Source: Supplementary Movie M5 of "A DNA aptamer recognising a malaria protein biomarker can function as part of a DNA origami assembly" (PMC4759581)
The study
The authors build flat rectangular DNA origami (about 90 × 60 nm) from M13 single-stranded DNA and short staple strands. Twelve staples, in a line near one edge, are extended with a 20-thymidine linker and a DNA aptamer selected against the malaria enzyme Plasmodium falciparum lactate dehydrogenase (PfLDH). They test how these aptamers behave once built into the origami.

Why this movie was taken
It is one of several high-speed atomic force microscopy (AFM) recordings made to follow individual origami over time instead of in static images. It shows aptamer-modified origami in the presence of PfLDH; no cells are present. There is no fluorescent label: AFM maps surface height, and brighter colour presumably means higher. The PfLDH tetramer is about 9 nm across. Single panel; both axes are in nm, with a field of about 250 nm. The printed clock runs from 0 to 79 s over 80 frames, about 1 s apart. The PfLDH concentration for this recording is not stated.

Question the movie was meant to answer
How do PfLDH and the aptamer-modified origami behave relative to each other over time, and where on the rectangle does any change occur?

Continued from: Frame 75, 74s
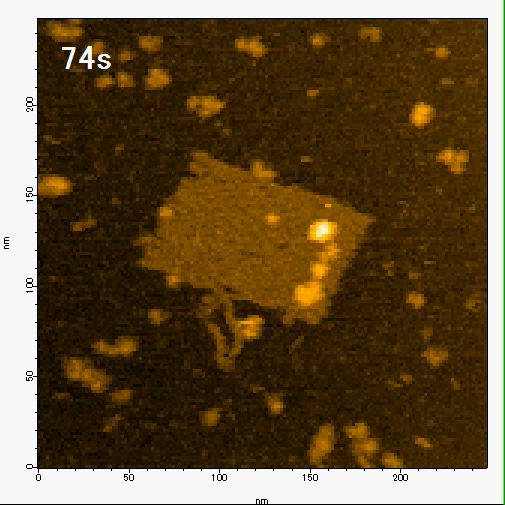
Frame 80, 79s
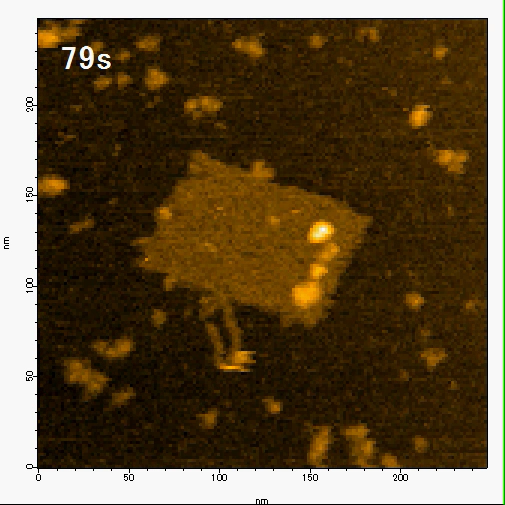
The loop visitor gives up its arm and is caught at the loop's outer tip, while the far-end PfLDH stays tall on the aptamer line through the end. The visitor sends a streak sideways at 76s, is a thin, slanted body at 77s, and is compact at the tip, about 22 nm away, at 78s. By 79s it is breaking into scan lines there. One molecule probably hopped between contacts, perhaps with a push from the tip, though replacement is possible.

The DNA gives little. The freed arm keeps its course to within about a nanometre, with at most 2 nm of shift just beside the visitor at the tip. The arms look more parallel mainly because the visitor now covers the bend where they converge, so the loop still appears anchored to the surface.

The speck near the far-end protein is gone by 75s, so it was no capture. The far-end enzyme has stayed about 44 seconds without visible release or loss of height. The corner site keeps only its low remnant and has not visibly been refilled. Its enzyme was therefore released or broken during the recording, and the frames do not say which.

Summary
A flat sheet of folded M13 DNA carries twelve PfLDH aptamers on flexible tethers near one short edge, so the enzyme can be captured there by reversible, non-covalent binding. At 0s a tall particle with a lower shoulder, probably PfLDH, already occupies the corner end of the aptamer line. A second, similar particle lands near the other end at 35s, looks flattened as if still moving, is round by 37s and keeps its height to 79s, about 44 s. The corner protein does not last. Its tall part becomes the lower of the pair from 47s and drops sharply between 55s and 56s, leaving a low body no taller than the ridge bumps.

On bare surface, every enzyme-height particle followed also ends low: one collapses at 8s, two by 21s, and the last sinks between about 58s and 66s, each to about half height and often as several lobes. From about 24s a lower visitor repeatedly contacts the presumed scaffold loop, reaching its outer tip at 78–79s. The sheet itself stays intact.

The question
Partly answered. One enzyme-sized particle joins the origami during the movie (absent at 34s, present at 35s, settled by 37s), and one present from the start is lost as a full-height particle between 47s and 56s. Both sites lie at the ends of the aptamer line, while the much larger bare face gains no lasting tall particle. The later arrival sits about 12 nm inward from the line's visible end, within plausible tether reach. This fits aptamer capture with residence of tens of seconds. Nanomolar affinity reported for a PfLDH aptamer displayed on DNA polyhedra (PMC6099927) is compatible with that.

The corner loss could be release beside a lower occupant or break-up of the enzyme in place, so no off-rate follows from it. One arrival, unlabelled particles, no aptamer-free origami and a bare-surface particle that stayed tall for nearly a minute leave specificity unproven.

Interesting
1. Tall particles turn into low, often multi-lobed ones within one or two scans, or over several seconds, and the corner enzyme ends the same way. Another recording of this study, Movie M1, has no origami in view, yet shows tall and low particles and the same collapse, so aptamers are not needed for it. Tetramer dissociation, flattening on the surface or tip damage are possible; in other work, scanning dislodged even streptavidin from biotin on origami (PMC7496922). Confidence is high for the height loss, low for cause. Test: cross-link the tetramer, vary tip force and scan rate, and measure particle volume.

2. The loop visitor lets go and re-contacts the same few places (28–32s, 56–60s, 76–79s). When compact it usually stands lower than the enzyme-height particles, so it may be a fragment or subunit binding single-stranded or bent DNA weakly, although exchange and tip pushing are possible. Confidence is moderate for repeated contact, low for its identity. Test: compare loops with and without complementary staples, with and without PfLDH.

3. Only the two ends of the line carry tall particles, and the vacated corner is not visibly refilled in 23 s. One 9 nm enzyme might engage several neighbouring aptamers, a remnant may block the corner, or few intact enzymes may be left in solution. Confidence is low with two molecules. Test: vary aptamer number and spacing, titrate PfLDH and map positions over many origami.

